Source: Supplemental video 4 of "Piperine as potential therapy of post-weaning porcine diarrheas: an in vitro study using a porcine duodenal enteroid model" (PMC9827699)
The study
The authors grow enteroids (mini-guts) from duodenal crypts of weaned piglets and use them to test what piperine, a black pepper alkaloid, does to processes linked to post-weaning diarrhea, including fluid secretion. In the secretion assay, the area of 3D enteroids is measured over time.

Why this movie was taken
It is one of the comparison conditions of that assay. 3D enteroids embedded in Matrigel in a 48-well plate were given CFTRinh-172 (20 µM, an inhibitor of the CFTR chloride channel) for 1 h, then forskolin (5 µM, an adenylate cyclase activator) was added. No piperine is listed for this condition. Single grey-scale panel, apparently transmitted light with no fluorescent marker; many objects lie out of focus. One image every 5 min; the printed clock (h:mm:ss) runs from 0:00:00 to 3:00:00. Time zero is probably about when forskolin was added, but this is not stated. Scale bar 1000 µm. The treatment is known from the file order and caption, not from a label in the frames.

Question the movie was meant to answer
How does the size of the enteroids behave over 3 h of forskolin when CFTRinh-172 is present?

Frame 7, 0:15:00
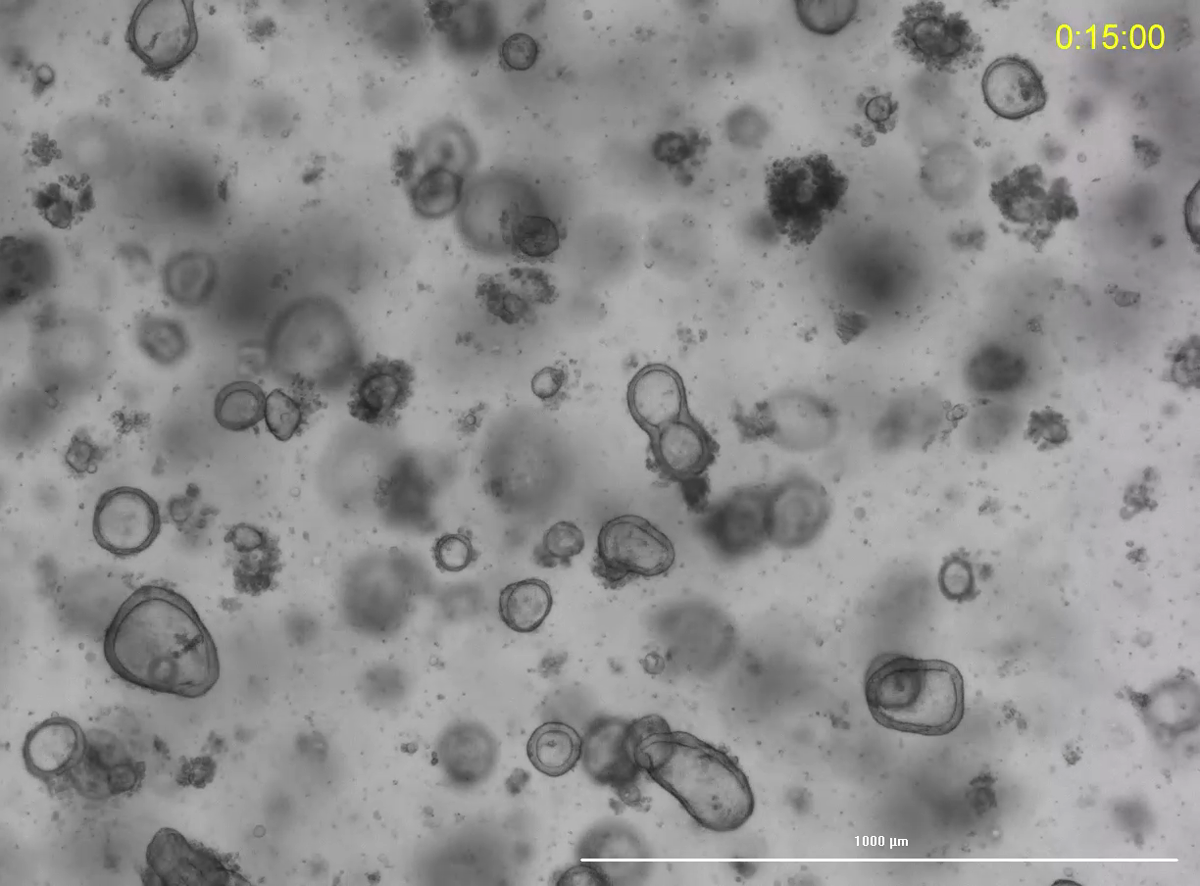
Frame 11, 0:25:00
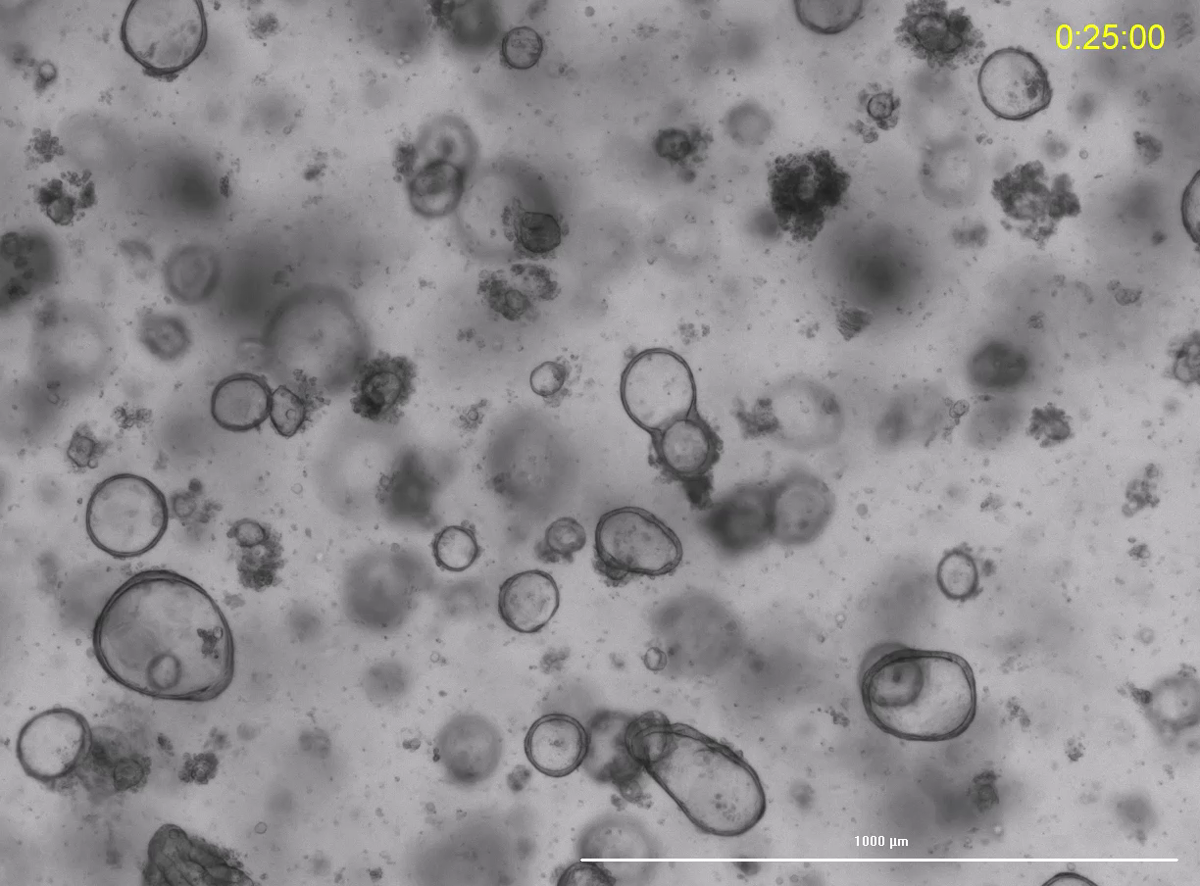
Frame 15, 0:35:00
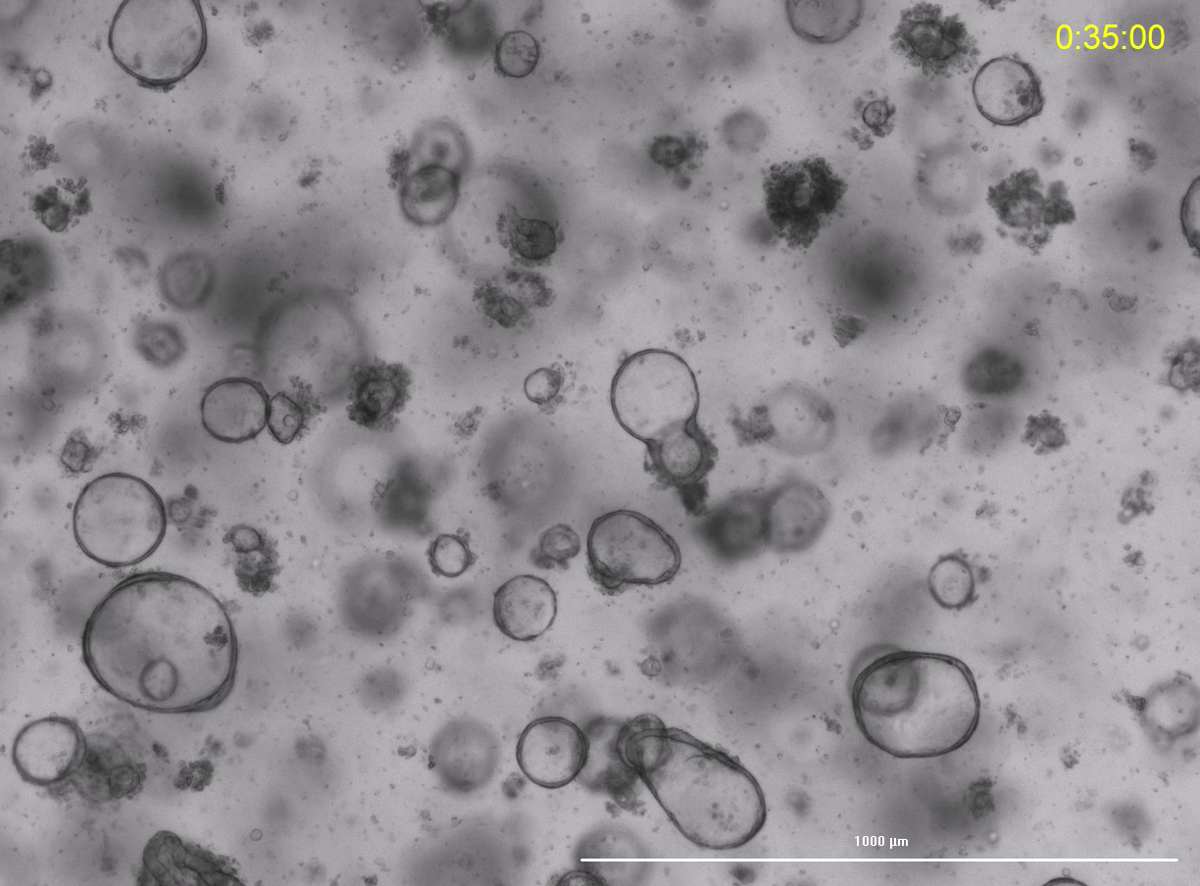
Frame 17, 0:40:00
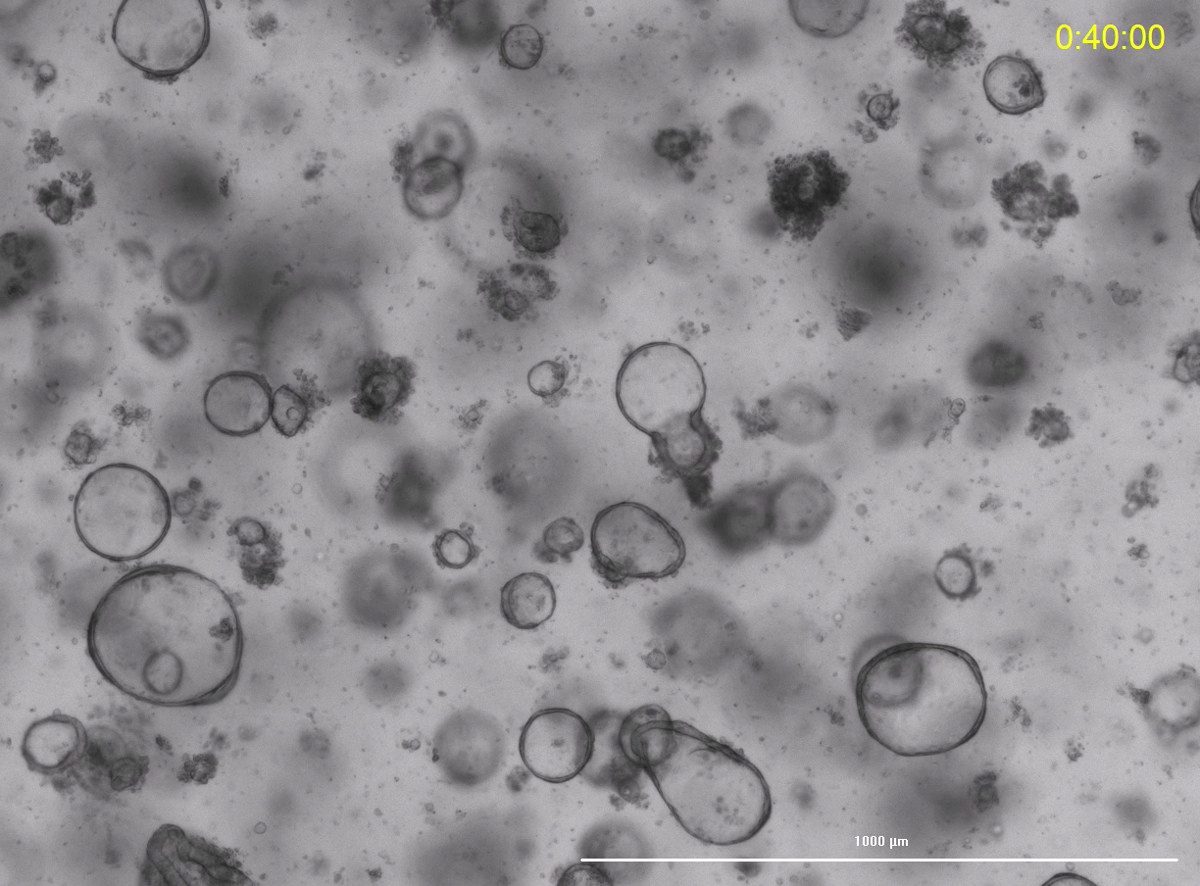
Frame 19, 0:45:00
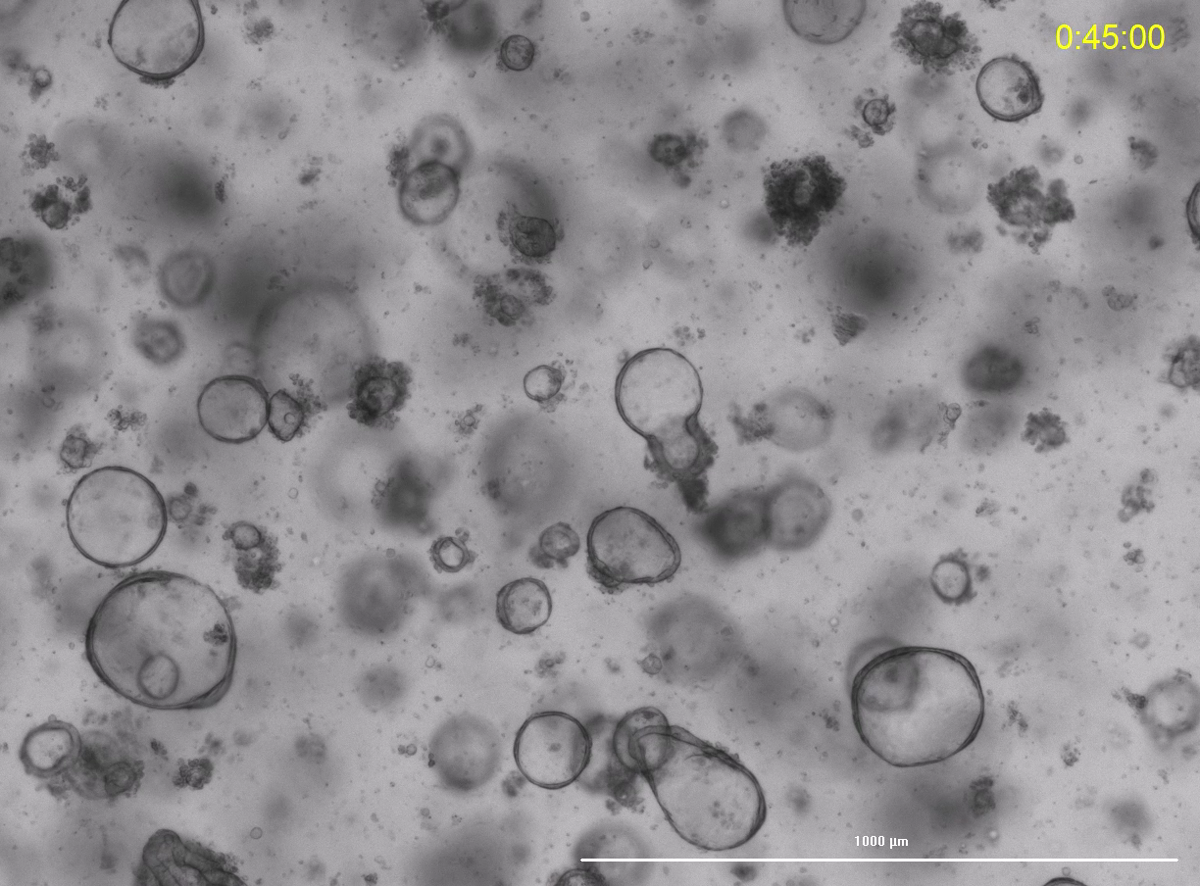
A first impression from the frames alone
Duodenal enteroids keep secreting for 3 h of forskolin despite CFTRinh-172. Seen: these sacs swell clearly by 0:15 and still refill at 3:00; the round cyst goes from about 100 to 155 µm by 0:35 and reaches about 175 µm at the end. Known: cAMP-driven swelling in intestinal organoids normally depends largely on CFTR. The companion vehicle sacs did not swell, so forskolin drives this. Inference: pig CFTR may be only partly blocked (species sensitivity, luminal mucus, drug binding or poor access in Matrigel), or another anion route carries the fluid. Refill rate does not fade with time, which argues against slowly developing inhibition.

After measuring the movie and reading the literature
Pig mini-guts swell despite a chloride channel blocker
In one well, 16 of 18 pig mini-guts given a drug meant to block their main chloride channel still swelled with fluid early on, at a rate not distinguishable from undrugged ones, as the paper itself reports; why the drug fails was not tested.

First, what could not be tested: no second well of this condition, no drug dose series, no positive control for the drug and no CFTR-null pig enteroids are available. The cause is therefore inferred.

Forskolin raises cAMP, which opens CFTR, and fluid following chloride inflates intestinal sacs. A CFTR blocker should slow that. Here it does not visibly do so: 16 of 18 tracked in-focus sacs in the one well grew by more than 15% in area by 0:35, against 21 of 22 with forskolin alone and 0 of 12 with vehicle. The round cyst went from 101 to 159 µm by 0:35 and measured 175 µm at the end, as stated; the cyst beside the elongated enteroid, however, ended at 102 µm. The early filling rate was 1.04 times that of forskolin alone, interval 0.70-1.83.

Several measurements lean the other way without being decisive: end size 1.76 against 2.15-fold, late gain ratio 0.65, optical-flow expansion 6.3 against 9.0, and the paper's own bar, about 2.35 against 2.8. Moderate inhibition is not excluded. The claim that refilling does not fade is only roughly true: refill slopes were 72 early and 62 late, below the initial ~100, but forskolin alone gave 70 and 60.

The paper already reports no inhibition by CFTRinh-172, in text and Fig. 6, and suggests insensitivity of pig CFTR. The nearest independent paper I opened, PMC11303713, supports this in patches: IC50 1.86 µM for pig, 0.08 µM for human. Yet 20 µM of free drug should still block nearly 90% of pig current (inference). Species sensitivity probably matters but needs help from bound drug, spare channel capacity or another anion route. Fig. 7, where GlyH-101 abolishes STa swelling and CFTRinh-172 does nothing, favours failure of this drug, at least for STa.

What remains new is small. GlyH-101 sacs started later (25 against 15 min) and filled at 0.52 times the forskolin rate (interval 0.22-0.94), then reached similar size; the sheet shows little growth at 0:15. Collapses occurred in 16 of 18 inhibitor sacs, 20 of 22 forskolin sacs and 13 of 19 GlyH-101 sacs, so final size may report a ceiling more than a rate. But this is one well each, the drug is not selective, start times may differ, and the optical-flow sum scarcely separates the two blockers (5.3 against 6.3).

Verdict: the swelling is real, ordinary and already published; its mechanism is untested here.

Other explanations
1. A non-CFTR forskolin pathway carries much of the fluid (authors' alternative: extra chloride secretion or blocked absorption). For: GlyH-101 does not significantly cut the 3 h endpoint in Fig. 6 and 15/19 of its sacs pass 1.15-fold by 0:35. Against: GlyH-101 lowers the early slope (ratio to forskolin 0.52, CI 0.22-0.94), but in one well and with a non-selective drug. ~25% as a main cause; untested. 2. Bound, degraded or poorly delivered drug: no positive control in the paper; untested; ~35% as contributor. 3. Moderate inhibition hidden by one well, collapses and sac choice: end fold 1.76 vs 2.15, end-gain ratio 0.65, flow 0.70 and the Fig. 6 bar all lean this way, none significant; ~30%. 4. Unrepresentative minority: rejected among in-focus sacs (16 of 18); out-of-focus sacs were not counted. 5. Focus, drift or brightness change: rejected, 0 of 12 vehicle sacs grow by 0:35 under the same imaging. Contributions can overlap.

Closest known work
Nearest: PMC9827699 (the source, opened): same result and same first explanation, given as a 3 h endpoint. Nearest independent: PMC11303713 (opened): pig CFTR ~20-fold less sensitive to CFTRinh-172 than human, traced to TMD2/TM8; excised patches, not organoids. It cites Stahl 2012 (PMC3328903) and Liu 2007 (PMC1894945) for species differences; both tried, neither readable. PMC9849171 (opened for species terms, no match): abstract says both blockers have off-target effects. PMC10187319 (abstract only): duodenal bicarbonate secretion to linaclotide without CFTR function in mouse and human; different agonist and readout. Left as new: only the early-rate comparison of the two blockers, from one well each.

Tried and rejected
Searches for pig intestinal organoid swelling with CFTR inhibitors found no closer paper. Unrepresentative-minority (within focus) and imaging-artefact readings tested and rejected. Refill slope as evidence against slowly developing inhibition was weakened: refills are mildly slower than initial filling with and without drug. First tracking attempt gave no output and was rerun per movie. Contour offsets at frames 1 and 73 were not a display error: they persisted with chained shifts.

